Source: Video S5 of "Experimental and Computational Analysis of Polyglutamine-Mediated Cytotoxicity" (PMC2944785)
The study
The authors express a huntingtin fragment with an expanded 103-glutamine tract (HttQ103) in cultured human U87MG glioblastoma cells, and use live imaging and computer modelling to study how protein aggregation, proteasome function, oxidative stress and the stress kinase p38MAPK relate to cell death.

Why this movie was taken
It is the oxidative-stress condition in a set that also has untreated, proteasome-inhibitor and p38MAPK-inhibitor movies. Cells were transfected with one construct encoding both HttQ103 fused to YFP (yellow) and mRFPu (red), a red fluorescent protein that the proteasome normally degrades quickly and that builds up when degradation is impaired. Buthionine sulphoximine (BSO, 5 mM), which depletes glutathione, was added 24 h after transfection. Single panel merging brightfield phase contrast (grey), YFP and RFP; not every cell is transfected. 10x objective, one image every 10 min for about 24 h, from 24 h after transfection. No clock or scale bar is visible.

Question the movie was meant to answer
In cells depleted of glutathione, how do the red reporter level and the distribution of the yellow HttQ103 protein, including any inclusion bodies, behave over time?

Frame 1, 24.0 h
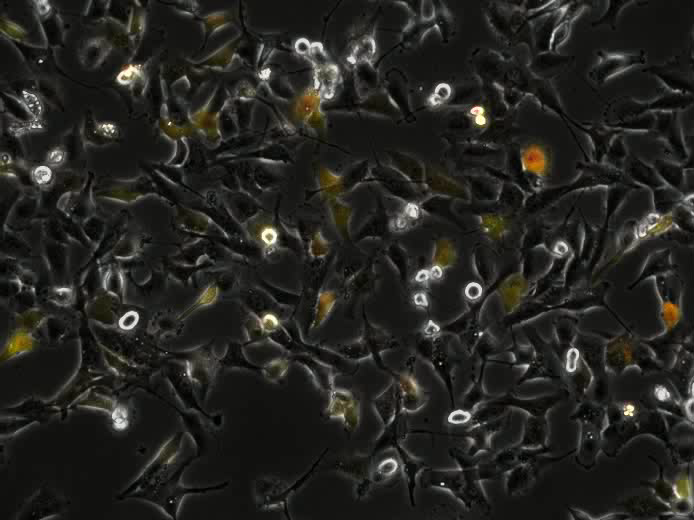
These U87MG glioblastoma cells are sharing out their protein-disposal capacity, and the transfected ones carry an extra load: HttQ103-YFP, whose long glutamine tract makes it prone to aggregate. Aggregation can gather soluble protein into a compact inclusion body. The same construct supplies mRFPu, which a working proteasome keeps scarce, so a rise suggests that degradation is falling behind synthesis, although stronger expression could also raise it. BSO blocks glutathione synthesis. Existing glutathione should drain over hours, leaving oxidants less well buffered, which could damage proteins, burden the proteasome and activate p38MAPK.

At the start, most of the culture is alive and attached, with spread, spindle-shaped cells extending long processes. In most expressing cells HttQ103 is still diffuse through the cell body, so it is probably largely soluble or in aggregates too small to resolve. The exception is a bright, rounded pair of bodies at upper right, which already holds compact HttQ103 with mRFPu beside it (clearest in the fluorescence-only version of this field), so aggregation began there before BSO could act. mRFPu already dominates in a few cells, suggesting that degradation is strained there too. Smooth, phase-bright round cells may be dividing or detaching, while shrunken, fragmented ones, some fluorescent, are probably dead. Untransfected neighbours offer a comparison for BSO toxicity without HttQ103.

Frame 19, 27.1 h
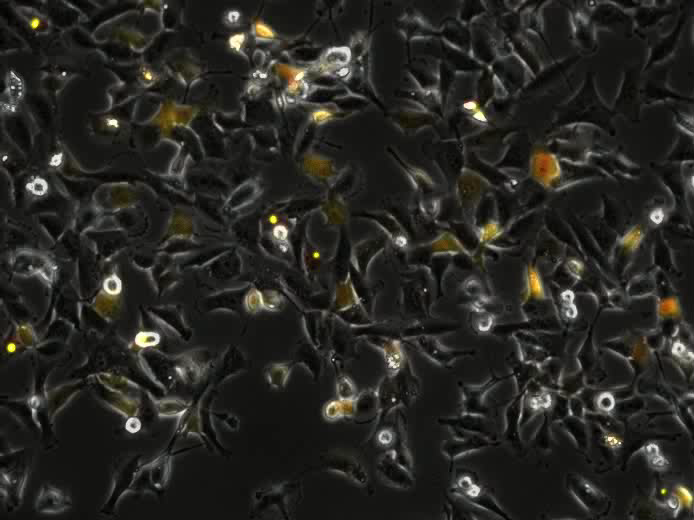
HttQ103 is now crossing from the diffuse state into inclusion bodies, one cell at a time and abruptly. The cell at the left margin is filled with diffuse HttQ103-YFP until 24.3 h but holds one compact focus by 24.5 h, which then persists. Five more cells follow between about 25.6 and 27.1 h, the last of them partly hidden beneath a phase-bright doublet at lower left. Once a seed forms, it probably grows by capturing soluble protein, which fits the dimming of the surrounding cytoplasm. Around at least two foci a weak mRFPu haze remains, so the reporter is not visibly drawn in; losing the overlying YFP may simply unmask it.

Many other expressing cells keep HttQ103 diffuse, while several shift toward mRFPu and brighten, consistent with degradation lagging. Continued synthesis and cell contraction could contribute. Glutathione loss is probably still incomplete, and without a control here these changes cannot be pinned on BSO. Unlabelled cells largely stay attached, and paired round cells suggest some still divide.

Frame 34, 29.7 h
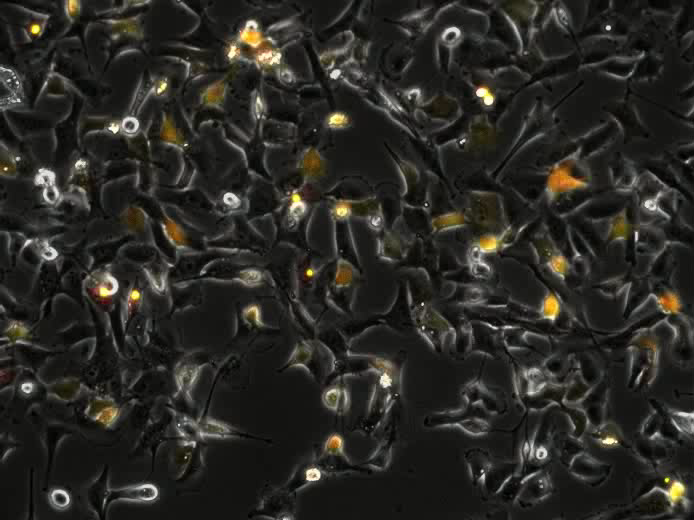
HttQ103 keeps condensing, and the switch is quick in each cell. The lower-left inclusion emerges plainly from beneath the unlabelled doublet by 27.5 h. In a neighbour beneath a round cell, diffuse HttQ103 is still present at 28.0 h, a tiny point appears at 28.1 h, and by 28.5 h nearly all of it is in one focus, with mRFPu left spread around it. The soluble pool seems to drain within half an hour, as expected if a seed captures monomer faster than synthesis replaces it. Near mid-field another cell contracts sharply at about 29.5 h, but its HttQ103 stays diffuse, so its brightness is concentration rather than aggregation. Earlier inclusions persist, so forming one is not immediately lethal; the left-margin cell's focus simply leaves the field.

Several cells that keep HttQ103 diffuse gain mRFPu relative to YFP, including two at centre-left, suggesting that degradation is slipping without a visible inclusion. Meanwhile, some bright expressing cells contract and round up without a resolvable inclusion, possibly an early sign of death, and this could concentrate both signals. Most unlabelled cells stay spread, so BSO alone is not yet broadly toxic.

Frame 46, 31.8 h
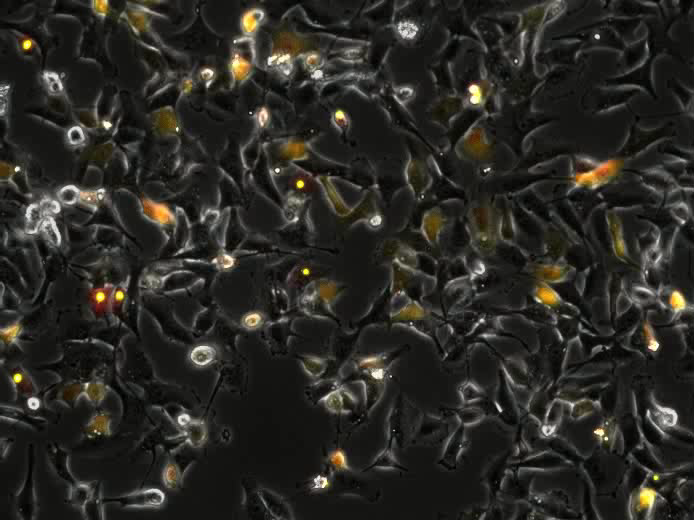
HttQ103 aggregation is now separating from reporter build-up. The two neighbouring inclusion-bearing cells at left keep stable foci while mRFPu deepens around them, most clearly in the left one. Sequestering HttQ103 therefore has not visibly restored reporter degradation there; continued synthesis could also contribute. Another inclusion forms at about 30.0 h in a contracted cell above centre, its HttQ103 gathered at one end and mRFPu left beside it. The focus returning at the left margin is probably the cell that left earlier.

Cells with diffuse HttQ103 also accumulate mRFPu, yet the brightest, at right, elongates and stays attached. A different fate meets a bright, contracted cell right of centre: its HttQ103 is still diffuse at 30.7 h, then fades almost completely by 31.8 h and leaves no focus, as expected if the membrane failed while the protein was soluble.

One unlabelled round cell becomes a doublet by 30.4 h, consistent with division. Another, at the top, turns from smooth to blebbed by 30.7 h, resembling apoptosis, so death is not confined to visibly expressing cells.

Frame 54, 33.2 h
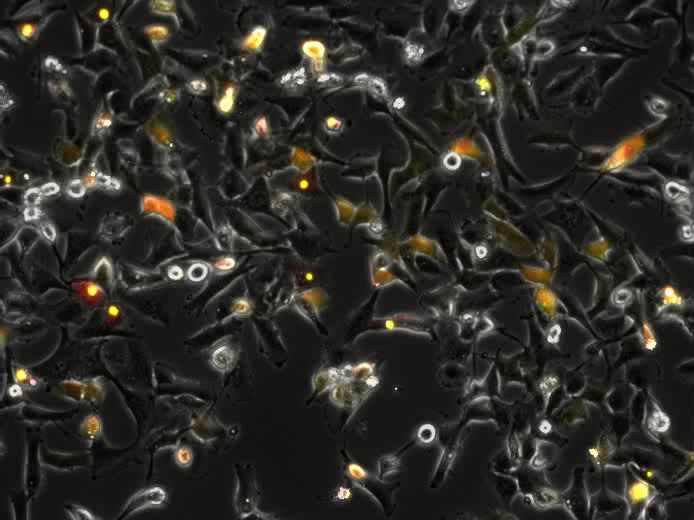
HttQ103 keeps switching into inclusions, while other cells die and show what an aggregate leaves behind. A mid-field cell holds diffuse HttQ103 at 32.3 h and a focus by 32.5 h; by 33.0 h its thin body retains mainly mRFPu, as expected if the seed drained soluble HttQ103 but left the reporter behind. Cells at the left and top margins also condense theirs by about 32.5 h. The older inclusion-bearing pair moves apart, so both probably remain alive, although mRFPu stays high in the left one.

The bright pair of bodies at upper right, which has carried compact HttQ103 since 24.0 h, loses its mRFPu between 31.9 and 32.1 h and its phase brightness by 32.3 h but keeps its YFP. This is what a failed membrane would do: soluble reporter leaks away while insoluble aggregate stays. A bright cell at the right edge fragments by 33.2 h without a clear inclusion, resembling apoptosis. One spread cell near the top rounds up abruptly between 33.0 and 33.2 h; its brightening is at least partly concentration, and mitosis or death could follow.

An unlabelled round cell at upper left blebs from 31.9 h and then collapses, while most unlabelled neighbours stay spread. BSO may contribute to these deaths.

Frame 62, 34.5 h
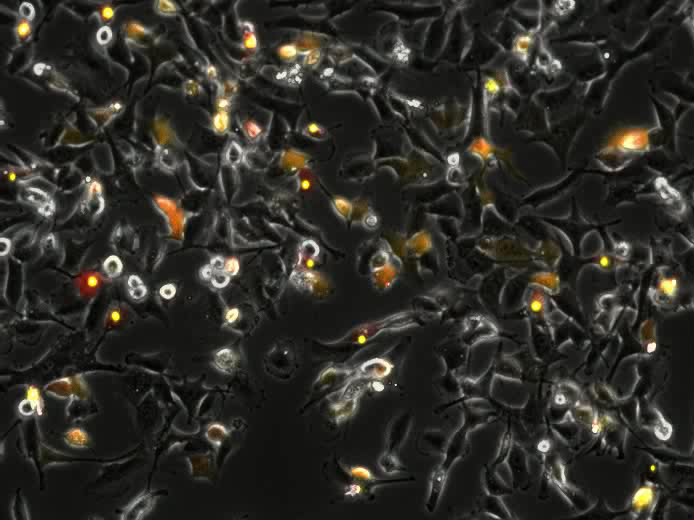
HttQ103 keeps switching from the soluble pool into inclusions, now in cells that had held it diffuse for hours. Right of centre, one cell condenses its HttQ103 between 33.2 and 33.5 h, leaving mRFPu beside the focus. A neighbour goes from diffuse at 33.7 h to a bright point with a faint haze at 33.8 h, so capture can be nearly complete within about 10 minutes. A contracted cell near the top shows a focus beside mRFPu by 34.4 h.

The mid-field inclusion-bearing cell stays elongated and moves with its focus, so it is probably alive. Another inclusion, left of centre, acquires blebbed material around it by 34.4 h, but a dying neighbour could supply this.

The cell near the top that rounded up at 33.2 h becomes two lobes by 33.8 h, one of which respreads by 34.5 h, so its rounding was mitosis. Both lobes carry diffuse HttQ103 and mRFPu and neither holds an inclusion yet. Several unlabelled round cells also become doublets, suggesting that BSO has not stopped proliferation.

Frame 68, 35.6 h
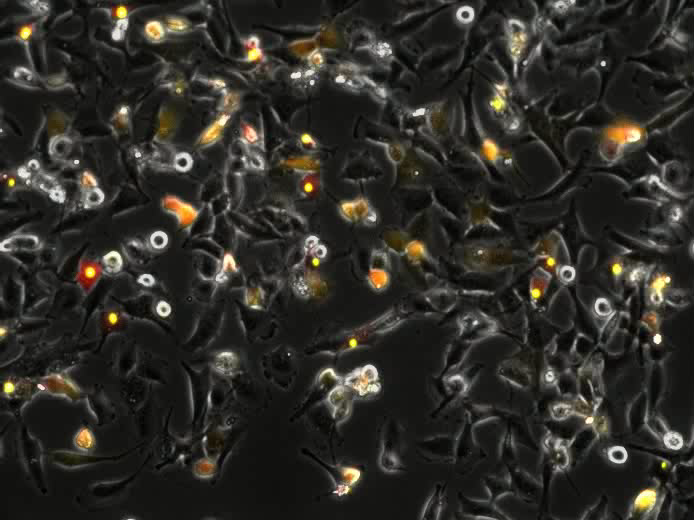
HttQ103 is still condensing, and neighbouring expressing cells do so independently rather than together. Right of centre, the cell directly above one that formed its inclusion about two hours ago keeps HttQ103 diffuse until about 35.2 h, then gathers it into a focus by 35.4 h. The older inclusion below persists while mRFPu becomes distinct beside it. The strongly mRFPu-positive inclusion cell at left stays attached and keeps its reporter high, so this cell tolerates an inclusion and apparently lagging degradation together for hours.

Death can still proceed without a resolvable inclusion: the expressing group below centre draws in its processes and becomes a cluster of blebs by 35.4 h, resembling apoptosis.

Unlabelled cells are also turning over by division. Two spread cells at left round into smooth, phase-bright balls by 35.1 to 35.2 h, probably entering mitosis, and another nearby becomes a doublet by 35.1 h. Glutathione depletion, if effective by now, has not shut down their cell cycle.

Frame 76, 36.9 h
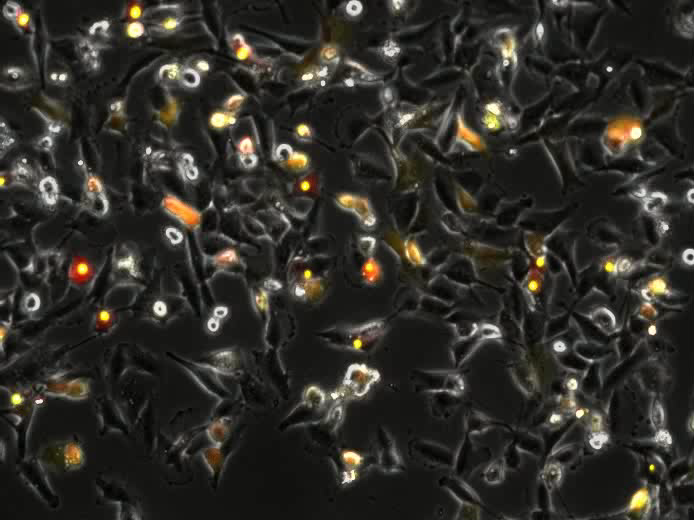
The inclusion-bearing cell at left with the strongest mRFPu is now losing its spread shape: it is angular until 36.1 h and a compact ball by 36.3 h, still holding its inclusion. This could be early death or mitosis. Because it keeps its soluble reporter, its membrane is probably intact, and contraction may account for part of the mRFPu brightness. The tolerance I described for this cell may be ending.

Diffuse HttQ103 can also precede abrupt contraction. An elongated expressing cell at upper left collapses into a bright, lobed ball between 36.3 and 36.4 h, without a clear inclusion beforehand, so its brightening probably reflects concentration. In contrast, a mid-field cell with strong mRFPu appears to condense its HttQ103 between 36.8 and 36.9 h, leaving reporter around a new focus.

Beside the rounded inclusion cell, a phase-bright cell breaks into granular debris by about 36.3 h. Yet three smooth, unlabelled round cells become doublets, so proliferation continues alongside death.

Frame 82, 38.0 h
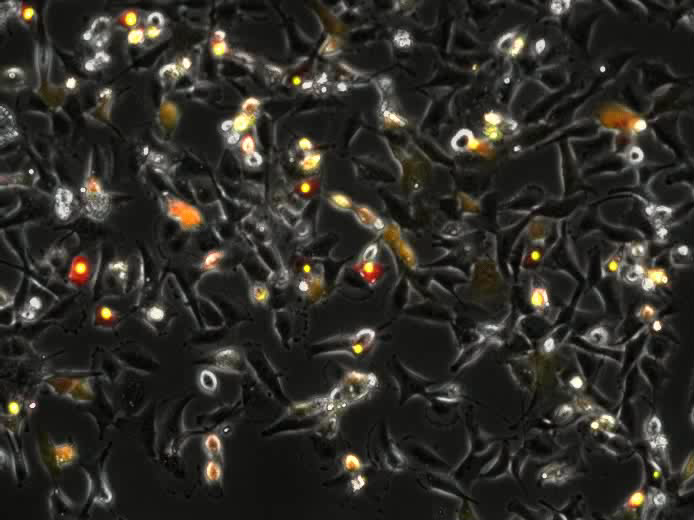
Unlabelled cells are completing division while others beside them die. Below the elongated mRFPu-bright cell at left, round cells and doublets flatten back onto the dish by about 37.3 to 37.5 h, as expected after mitosis. But two unlabelled cells at far left turn granular and blebbed, one by 37.1 h and its figure-eight-shaped neighbour by 37.5 h, resembling apoptosis, so a doublet does not guarantee a surviving pair.

The new mid-field inclusion holds, with mRFPu now plain around it, and another focus appears near the top between 37.6 and 37.8 h. The strongly mRFPu-positive inclusion cell at left stays compact without dividing or fragmenting, weakening both outcomes I proposed. Right of centre, the lower inclusion-bearing cell contracts into a phase-bright body by about 37.8 h, possibly dying, while its upper neighbour keeps its focus. Without clear inclusions, the expressing pair at lower left also rounds up by 37.8 h, probably concentrating its reporter.

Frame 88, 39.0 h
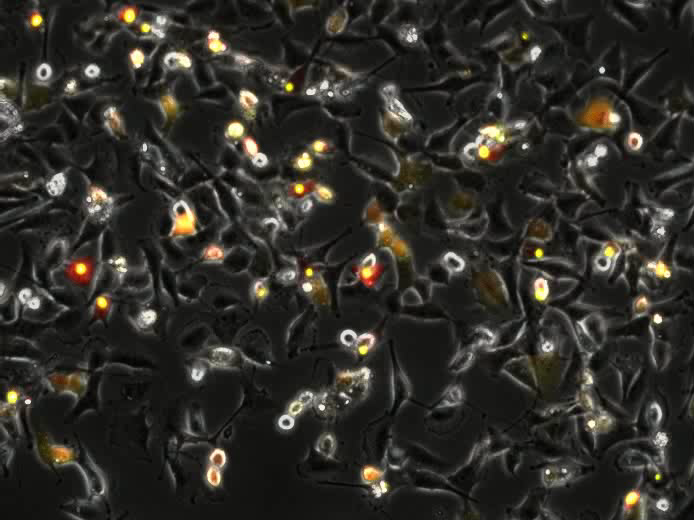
HttQ103 goes on condensing without taking mRFPu with it. In the expressing cell beside a phase-bright round cell at upper right, HttQ103 resolves into a distinct focus between about 38.0 and 38.5 h, leaving an mRFPu-rich body next to it. The thin cell near the top that formed its inclusion last interval now shows mRFPu alongside, as expected once soluble HttQ103 has drained away.

The strongly mRFPu-positive inclusion cell at left becomes angular again by about 38.5 h with its inclusion and reporter retained, so its rounding was reversible and I was too quick to suggest that its tolerance was ending. Its lower neighbour also keeps both.

A cell with diffuse HttQ103 at left-centre draws in and brightens by 39.0 h, at least partly by concentration. A weakly mRFPu-positive cell at upper right rounds into a smooth ball by 39.0 h, either entering mitosis or detaching. Unlabelled round cells still become doublets, so division evidently continues more than a half-day into BSO treatment.

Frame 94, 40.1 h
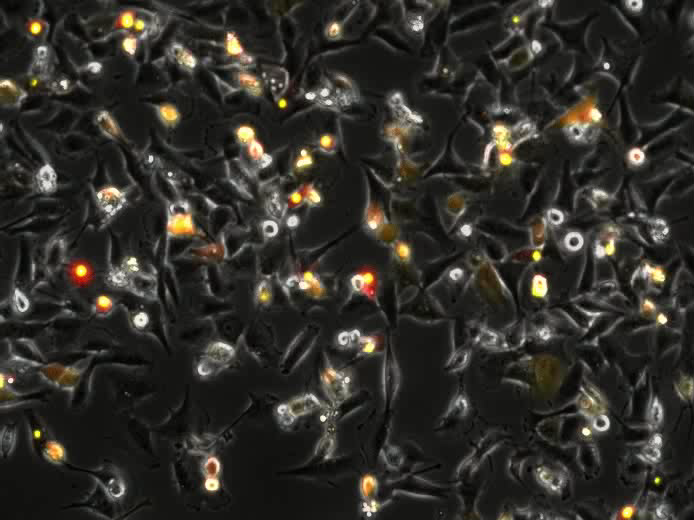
HttQ103 is still entering inclusions late in the movie. At lower left, a cell with dim diffuse HttQ103 holds one small focus by about 39.4 h, which persists as the surrounding YFP fades. A similar point appears near the upper left margin by 39.9 to 40.1 h, but is too recent to call stable. Right of centre, the older inclusion-bearing cell stretches a thin mRFPu-containing body away from its focus, so it is probably alive and still carrying undegraded reporter.

Other cells contract while HttQ103 remains diffuse. The lowest cell of the central chain draws into a bright body by about 39.4 h, and one at upper left rounds up by 40.1 h; both probably concentrate their fluorescence, and neither outcome is clear yet.

Unlabelled cells also diverge: one right of centre becomes a smooth ball by 39.4 h, either entering mitosis or detaching on the way to death, while a mid-field round cell becomes lobed, then small and irregular, more like death than division. The weakly mRFPu-positive ball at upper right remains rounded and undivided, so mitosis is unconfirmed.

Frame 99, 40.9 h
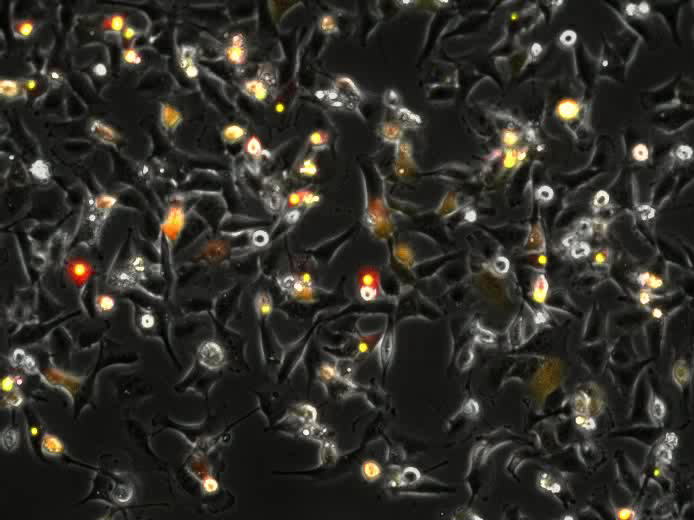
HttQ103 adds no clear new inclusion in this interval; older ones come back into view instead. In a small cell right of centre, the focus that stands out from about 40.4 h is the one its HttQ103 had condensed into hours earlier, uncovered as overlying phase-bright blebs move off. In the lower central cell beside the unlabelled doublet, mRFPu reappears as a thin body next to a long-held HttQ103 focus by 40.4 h, so the undegraded reporter again stays outside the inclusion. Aggregation is therefore intermittent across the culture, and the foci themselves are durable.

Contraction is the other fast change. The spread, mRFPu-rich cell at upper right pulls in from about 40.6 h and is a smooth, bright ball by 40.7 h, concentrating both proteins; mitosis or early death could follow. Conversely, a mid-field expressing cell flattens and dims by 40.9 h, showing how strongly shape affects brightness.

The unlabelled ball right of centre, smooth since 39.4 h, breaks into blebs between 40.2 and 40.4 h without dividing, resembling apoptosis. The weakly mRFPu-positive ball remains undivided after nearly two hours, making ordinary mitosis less likely.

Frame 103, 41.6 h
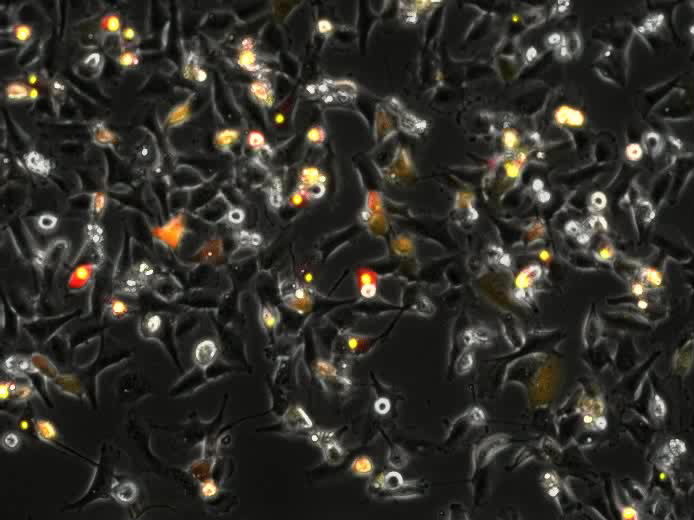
A cell carrying a heavy load of both proteins has just divided, and its HttQ103 is already starting to condense. The mRFPu-rich cell at upper right, which rounded at 40.7 h, stays a single ball until 41.3 h and is a bright pair by 41.4 h, which settles its rounding as mitosis rather than early death. Both daughters receive HttQ103-YFP and reporter, as expected when soluble cytoplasm is split, but by 41.6 h one of them shows a compact, brighter HttQ103 spot. Lagging degradation, if that explains its reporter, did not block division here.

Elsewhere, a second focus forms by 41.3 h beside the recent one near the upper left margin, and a small point appears at 41.6 h in the mRFPu-rich upper cell of the mid-field pair. The strongly mRFPu-positive inclusion cell at left elongates by 41.6 h with its focus intact, reinforcing its long tolerance. At left-centre, an expressing cell spreads into a triangle and shifts toward mRFPu without a focus, so degradation may be slipping there.

Among unlabelled cells, one near mid-field goes from smooth to lobed by 41.1 h, either dying or dividing, while others round up. The weakly mRFPu-positive ball remains undivided.

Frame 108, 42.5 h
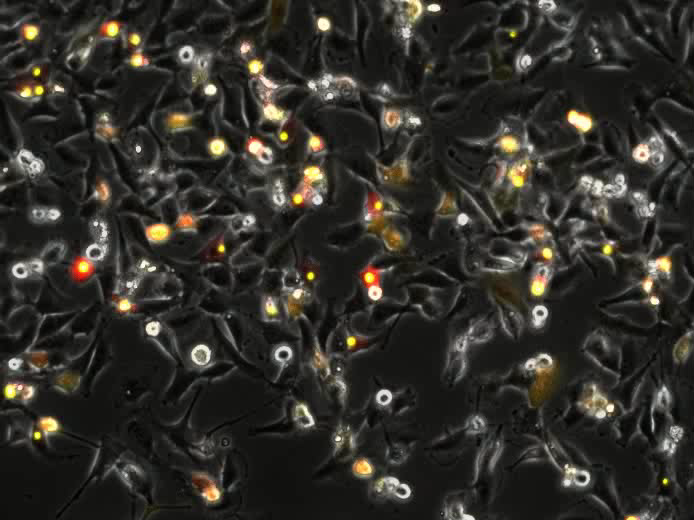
HttQ103 condensation is reaching several cells that already carried mRFPu. At upper right, one of the two new daughters holds a distinct focus by 41.8 h, within about 20 minutes of the cell splitting, with its mRFPu pushed to one side; its sister keeps HttQ103 diffuse. In the elongated mid-field pair, the small point in the upper cell grows into a bright focus by 42.0 h, with mRFPu left beside it. The dim cell next to the triangular one at left-centre does the same from about 41.8 h, its focus clear by 42.1 h within a faint mRFPu-positive body. A third focus joins the two near the upper left margin at about 42.1 h, in the rounded mRFPu-containing cell there. These cells fit a sequence in which reporter builds up before a visible inclusion, though loss of overlying YFP exaggerates the shift.

The triangular cell contracts into two bright bodies by about 42.1 to 42.3 h, either dividing or separating from an overlapped neighbour. The strongly mRFPu-positive inclusion cell at left rounds up again, which proved reversible before. The two daughters at upper right remain compact about an hour after division, so their survival is unsettled.

Unlabelled division continues: one cell right of centre rounds by 41.8 h and is a doublet by 42.3 h, so BSO still permits a prompt mitosis.

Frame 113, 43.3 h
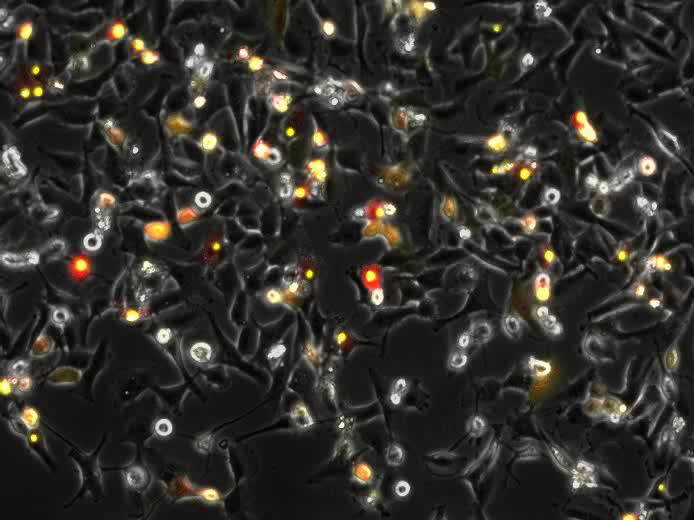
HttQ103 shows no clear new inclusion in this interval; existing ones become easier to see as neighbouring cells move apart. In the expressing cluster right of centre, the focus that stands out by 43.0 to 43.2 h, with mRFPu around it, is the inclusion that condensed there at about 38.0 h and had been crowded by bright material. Small YFP-positive fragments lie beside it, possibly from a dying neighbour. At upper right, the inclusion-bearing daughter keeps its focus with mRFPu plainly separate from it, while its sister elongates with HttQ103 still diffuse, so two cells that shared one cytoplasm less than two hours ago now handle the protein differently.

The two bright bodies at left-centre stay unequal, one richer in HttQ103 and the other in mRFPu. Sisters should inherit similar ratios, so I now favour separate neighbours over the division I offered as an alternative. The strongly mRFPu-positive inclusion cell at left remains round and intact.

Among unlabelled cells, one beside that pair rounds into a smooth ball between 43.0 and 43.3 h, either entering mitosis or detaching, and a lower mid-field ball becomes a doublet by 42.8 h. Another at lower right turns granular by 43.3 h, resembling death.

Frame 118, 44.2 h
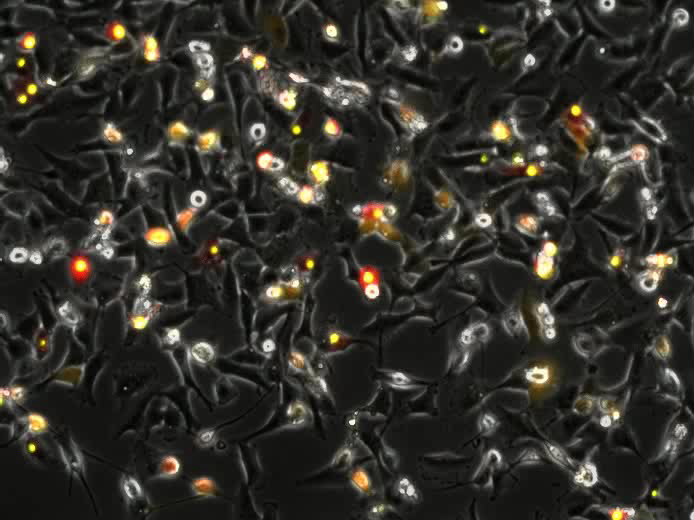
The daughters of the mRFPu-rich cell that divided at upper right now respread and show different HttQ103 states. One carries the focus it gained soon after division, with a dim mRFPu-positive body around it by 44.2 h, while its sister stretches out beside it with HttQ103 still diffuse and mRFPu rich in its centre. Division therefore diluted neither load enough to prevent aggregation in one daughter, yet it did not force it in the other, and at least the spreading sister has survived nearly three hours. At the left, a dim diffuse cell gathers HttQ103 into a focus by about 43.7 to 43.9 h, leaving mRFPu around it.

An older inclusion does not guarantee a stable shape: the upper cell of the stacked pair right of centre contracts abruptly between 43.5 and 43.7 h and stays phase-bright, possibly dying. At lower left, an mRFPu-rich cell rounds up by about 43.9 h without a clear inclusion. The strongly mRFPu-positive inclusion cell at left remains round.

Unlabelled balls right of centre and at lower left become doublets by about 43.7 h; the latter flattens soon after, so mitosis and reattachment still work under BSO.

